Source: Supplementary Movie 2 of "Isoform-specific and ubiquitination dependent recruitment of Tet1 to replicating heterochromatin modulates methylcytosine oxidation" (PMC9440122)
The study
Tet enzymes oxidise the DNA mark 5-methylcytosine. The authors compare full-length Tet1 with a shorter isoform, Tet1s, which lacks the N-terminal part including the zinc finger domain, and ask where each sits in the nucleus through the cell cycle and what controls this.

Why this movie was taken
It is the full-length Tet1 half of a pair; Supplementary Movie 1 shows Tet1s. C2C12 mouse myoblasts were co-transfected with mRFP-PCNA and GFP-Tet1 and imaged live by spinning disk confocal microscopy from about 8 h after transfection. Cells with an early S-phase PCNA pattern were chosen for filming. PCNA is part of the DNA replication machinery; its nuclear pattern reports S-phase stage and marks where DNA is being copied. GFP-Tet1 reports the location of the overexpressed protein. Three panels: PCNA alone in grey (left), Tet1 alone in grey (middle), merge with PCNA red and Tet1 green (right). One frame every 20 min, printed clock 0 to 560 min. Scale bar 5 µm.

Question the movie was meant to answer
How is full-length Tet1 distributed in the nucleus over time, and how does its distribution compare with that of PCNA?

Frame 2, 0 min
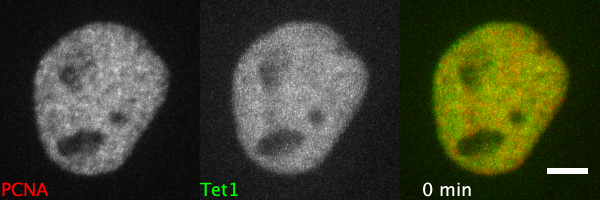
This is the nucleus of a mouse myoblast early in genome duplication. PCNA is the sliding clamp that holds polymerases and many maintenance enzymes on DNA being copied. In mouse cells, gene-rich euchromatin generally replicates first, at many tiny sites; heterochromatin at the nuclear and nucleolar edges follows, and the pericentromeric chromocenters come later, so PCNA changes from fine speckle to larger foci. Tet1 oxidises 5-methylcytosine, and the full-length protein keeps the N-terminal region and zinc finger that Tet1s lacks. The movie asks whether this form follows the replication machinery as it moves through these compartments, or keeps a distribution of its own.

PCNA now forms a fine, low-contrast granular pattern throughout the nucleoplasm, which fits the early S phase for which the cell was selected; the weak contrast probably reflects many small, unresolved sites over a pool of unbound clamp. GFP-Tet1 is strongly nuclear but smoother, with no distinct foci. Both proteins are depleted from the same three dark regions, most likely nucleoli. They therefore share the nucleoplasm, but that broad overlap does not show that Tet1 is at replication sites, especially as it is overexpressed. Larger PCNA foci later would give a clearer test.

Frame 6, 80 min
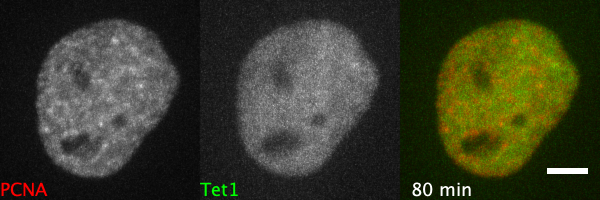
Replication is gathering into more distinct sites: by 80 min PCNA stands out as small bright foci across the nucleoplasm, with some along the nuclear edge and beside the large nucleolus. The pattern stayed finely granular until about 60 min and sharpened mostly in the last step. Probably more clamp is now loaded on clusters of neighbouring replicons, as early euchromatic domains finish and later-replicating chromatin starts. This could be the start of the shift toward mid S phase, but foci still fill the interior, and a small change in focal plane could also sharpen them.

Full-length Tet1 does not follow this change. It stays diffuse outside the nucleoli, with no matching foci, so the merge shows PCNA-rich spots against an even Tet1 background. That argues against strong Tet1 accumulation at active forks, although weak or brief binding could be hidden in the large overexpressed pool. Its slight dimming is probably bleaching, rather than protein loss.

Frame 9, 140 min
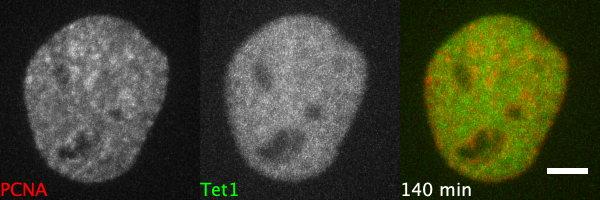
Replication is moving into larger, clustered domains, probably on its way into mid S phase. PCNA foci keep becoming more distinct through 100 min, roughly doubling in number between 80 and 140 min, and by 120 min the clamp gathers into broader patches, up to about 1 µm across, in one half of the nucleus and along parts of the nuclear edge. Most of this persists at 140 min. PCNA also borders and indents the large nucleolus, where heterochromatin generally replicates after most euchromatin. Interior patches remain, so the switch is incomplete, and the individual sites are probably turning over between frames as replicons finish and neighbours start.

Full-length Tet1 still shows no matching enrichment. Around the large nucleolus its depleted zone looks wider than that of PCNA, leaving a PCNA-rich rim. Either loaded clamp is filling in a zone that diffuse proteins enter poorly, or Tet1 is relatively sparse in this replicating perinucleolar chromatin. Tet1 signal recovers somewhat by 120–140 min; a display step explains part of this, and focus or new synthesis from the transfected plasmid could explain the rest.

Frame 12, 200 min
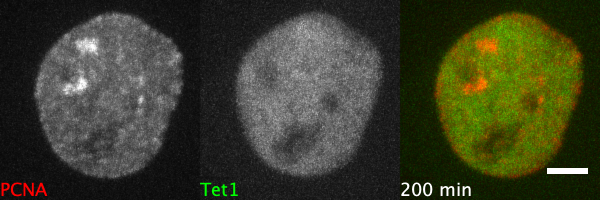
Replication now concentrates in a few large chromatin domains while PCNA also marks the nuclear rim, which supports entry into mid S phase. Near a smaller nucleolus, where a weak cluster of about 1 µm was already visible, a PCNA patch 2–2.5 µm across lights up by 160 min. It peaks as a compact body about 3 µm wide at 180 min and is weaker and looser by 200 min. A second patch, bordering that nucleolus, is faint at 160 min, strong by 180 min and still about as strong at 200 min. Elsewhere the interior patches fade, apart from small foci near another nucleolus.

Such a rapid rise implies many origins firing almost together in each domain. The two are most likely inactive X chromosomes: C2C12 cells are nearly tetraploid, about 95% of those with a marked inactive X carry two, and these replicate synchronously in mid S phase (PMC11514477). Chromocenter clusters remain possible, as no DNA or X marker is present here.

This is the clearer test: full-length Tet1 shows no enrichment at either patch, even at peak clamp loading. High local replication is therefore not enough to concentrate it visibly.

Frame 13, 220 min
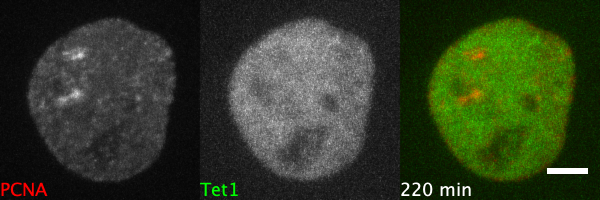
Replication in the two large domains continues, now drawn into narrower streaks. Each PCNA patch thins from roughly 2 µm wide to about 1.5 µm while its brightest part stands out more strongly against the nucleoplasm, so the amount of loaded clamp in each has hardly changed since 200 min. Probably some replicons in each domain have finished while forks remain crowded along the rest. The first domain is past its 180 min peak; the second, beside the smaller nucleolus, has held a steady level. With 160–220 min spanned, the pair matches the roughly 80 min that inactive X replication lasts on average in C2C12 cells (PMC11514477), which strengthens that identity without proving it. PCNA looks dimmer throughout, but its background dims by the same third, so this is a change in imaging or display rather than clamp unloading. The nuclear rim remains weakly marked and small foci persist in the interior, so mid S phase continues.

Full-length Tet1 stays diffuse and excluded from the nucleoli. It does not build up at the first domain 40 min after its peak, so there is no sign of delayed recruitment to this recently copied chromatin.

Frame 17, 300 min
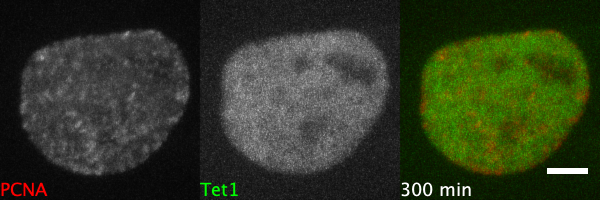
Replication has finished its burst in the two large domains and is now spread over many small heterochromatin sites, so the nucleus is well into mid S phase. The bright PCNA streaks collapse by 240 min, about 60-80 min after each patch appeared. Only a weak cluster persists on the same face of the smaller nucleolus. It is visible through 280 min and loosens into separate foci by 300 min, either late replicons of that domain or neighbouring perinucleolar chromatin. PCNA foci bead the nuclear rim from 240 min, and at 300 min interior foci become more numerous.

The nucleus also turns by roughly a third of a revolution, mostly before 280 min, carrying the nucleoli with it. In other cells, cytoskeletal motors drive such rotation. The nucleoli let us match sites across it, although tilt could change which foci are in the plane.

Full-length Tet1 remains diffuse, enriched neither at the PCNA-marked rim nor beside the nucleolus. Its independence from PCNA thus extends to peripheral heterochromatin.

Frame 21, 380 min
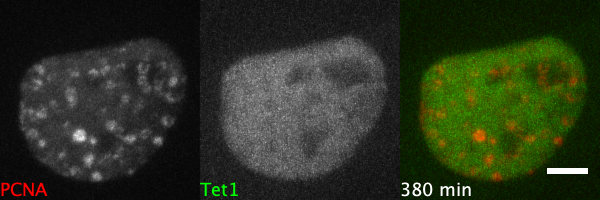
Replication has moved into compact heterochromatin, probably chromocenters, so the nucleus is passing from mid toward late S phase. The fine PCNA foci give way to fewer, larger clusters, many about 1 µm across, with a dimmer interior between them. An elongated patch beside a small nucleolus is bright at 320–340 min and reduced to smaller foci by 360 min, while a rounder body on the other side of that nucleolus lights up at 340 min and persists through 380 min. These domains thus fire in staggered bursts. By 380 min several clusters are ring- or horseshoe-shaped, as when DNA is copied at the surface of a chromocenter in other mouse cells. Since these forms appear only now, the looser patches at 160–200 min were less likely chromocenters.

Full-length Tet1 stays diffuse, with no matching focus even at the brightest body. Some PCNA rings at the large nucleolus lie within its Tet1-poor zone, supporting the earlier hint that Tet1 is sparse in perinucleolar chromatin.

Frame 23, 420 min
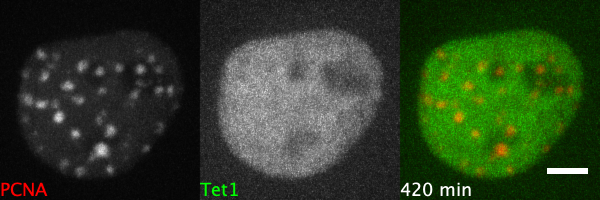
Replication is now concentrated in compact heterochromatin, and the nucleus has probably entered late S phase. At 400 min PCNA resolves into many separate clusters, several still ring-shaped. By 420 min there are fewer, slightly smaller and rounder foci, about 1 µm across, which stand out more strongly from the nucleoplasm, with weaker marking of the rim. This fits replication moving from chromocenter surfaces into their interior, a sequence seen in other C2C12 cells (PMC6949026), although rings could look solid in another focal plane. Firing remains staggered: a body at the lower nucleolus, moderate at 400 min, is the brightest site by 420 min, while the one that dominated at 380 min no longer stands out.

Full-length Tet1 forms no matching foci. PCNA foci lie inside Tet1-poor zones at both small nucleoli, so those dark zones probably include replicating perinucleolar heterochromatin as well as nucleolus. Tet1 looks brighter throughout the nucleus at 420 min, but the area outside the nucleus brightens by a similar proportion while PCNA and its background both dim. These are steps in imaging or display, not accumulation of Tet1 or loss of clamp.

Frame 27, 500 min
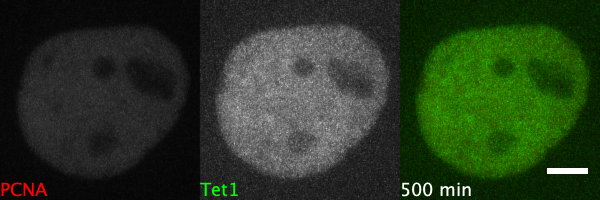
The cell finishes copying its genome and enters G2. PCNA foci drop from several dozen at 420 min to a scattering of small dots at 440 min, with one bright pair in the interior and a fading body by the lower nucleolus. By 460 min only one or two faint traces remain, and by 480–500 min none do. The last heterochromatin therefore completes within about 40 min, and the clamp is presumably unloaded as the final strands are joined. Nucleolar edges stay crisp, so lost focus is an unlikely explanation. Diffuse PCNA also occurs in G1, but coming straight after late S phase it means G2.

Full-length Tet1 does not change its distribution at this exit. The two proteins now look most alike, because PCNA has become diffuse rather than because Tet1 has joined it. Their depleted zones at the nucleoli now largely coincide, which fits the idea that loaded clamp had marked perinucleolar chromatin inside the Tet1-poor zones. Because unloaded PCNA is depleted there too, those zones probably admit little of any diffuse nuclear protein and need not exclude Tet1 specifically. Tet1 dims only gradually from 420 min, which gives no sign of a response to the end of replication.

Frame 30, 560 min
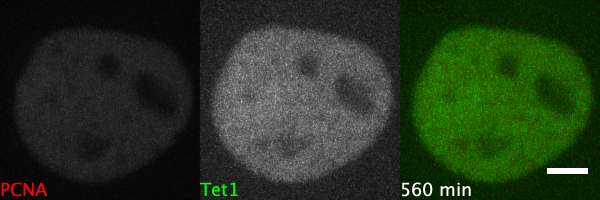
The cell stays in G2: PCNA remains diffuse and no replication focus returns through 560 min, about 80 min after the last traces disappeared. That persistence makes completed replication more convincing than a brief lull between domains. The nucleus stays intact with clear nucleoli and no visible chromosome condensation, so the movie ends before mitosis. Its cross-section keeps enlarging, from about 300 µm² at 500 min to nearly 320 µm² at 560 min, probably G2 growth, although flattening would look the same in one optical section. The nucleus rocks about 15° one way by 520 min, then turns back past its starting orientation by 560 min, carrying its nucleoli along.

Full-length Tet1 still fills the nucleoplasm and is reduced at the nucleoli. Its depleted zones match those of diffuse PCNA through 560 min, apart from a small Tet1-poor spot beside the lower nucleolus, so the depletion is probably general rather than particular to Tet1.

From early S phase into G2, then, PCNA reorganises repeatedly while Tet1 never forms matching foci. In this cell, overexpressed full-length Tet1 shows no visible coupling to replication; weak or transient binding remains possible, and why it stays diffuse needs the Tet1s comparison.

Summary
Cells copy their genome in a timed order, loading PCNA at active sites and unloading it when copying finishes. At 0 min PCNA is finely granular, as in early S phase. Foci sharpen by 80 min and gather into patches by 120–140 min. Two large domains, most likely inactive X chromosomes, then replicate together: the first peaks at 180 min, the second stays strong from 180 to 220 min, and both collapse by 240 min. PCNA next beads the nuclear rim and interior heterochromatin, and by 380 min forms rings and compact bodies, probably at chromocenters. These become fewer, rounder foci by 420 min and vanish by 480 min. PCNA then stays diffuse to 560 min, which after late S phase means G2; no mitosis follows. Over the movie the nuclear cross-section grows from about 220 to 320 µm².

Full-length Tet1 stays spread through the nucleoplasm and depleted at nucleoli throughout. The overexpressed protein therefore shows no visible response to the replication programme. Abrupt brightness steps, in PCNA at 220 min and in both proteins at 420 min, are shared by the background and are imaging or display changes.

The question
Full-length Tet1 is diffuse in the nucleoplasm from early S phase into G2 and does not concentrate where PCNA marks replication. The movie answers this clearly for visible enrichment in this cell. The strongest frames are 380–440 min, where Tet1 at bright PCNA foci stays within about 5% of its surroundings. In the companion movie, Tet1s does concentrate at comparable late foci, by roughly 20–25%, so recruitment of that strength would show. The patches at 180–200 min also lack Tet1. The similarity at 0 and 480–560 min reflects diffuse or unresolved PCNA, not recruitment.

It answers only partly whether Tet1 ever acts at replication sites: weak or brief binding could hide in the overexpressed pool. Each isoform is shown in one cell, this one without mitosis or G1, and what controls the distribution requires mutants.

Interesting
Two large domains replicate almost together at 160–220 min, before the ring-shaped foci. Their number, timing and roughly 80 min duration match the two inactive X chromosomes usual in C2C12 cells (PMC11514477). Without a marker this remains probable, not proven. Xist RNA or H3K27me3 labelling, with X-chromosome and major-satellite DNA FISH after filming, would test it.

Tet1-poor zones extend beyond the PCNA-poor areas at nucleoli while DNA is copied there, and at 380–420 min PCNA foci lie inside them. Once PCNA is diffuse, from 460 min, the two sets of zones largely coincide. Perinucleolar heterochromatin probably keeps out diffuse proteins generally, with loaded clamp the exception, although tilt or focus could contribute. Z-stacks with DNA and nucleolar markers, plus GFP-alone and size-matched GFP controls, would test it.

The nucleus turns by about a third of a revolution, mostly between 220 and 280 min, carrying its nucleoli. The turn is clear, but a link to S phase is a guess; cytoskeletal motors are a likely cause. Tracking many cells through the cycle, with dynein inhibition or LINC-complex disruption, would test both.

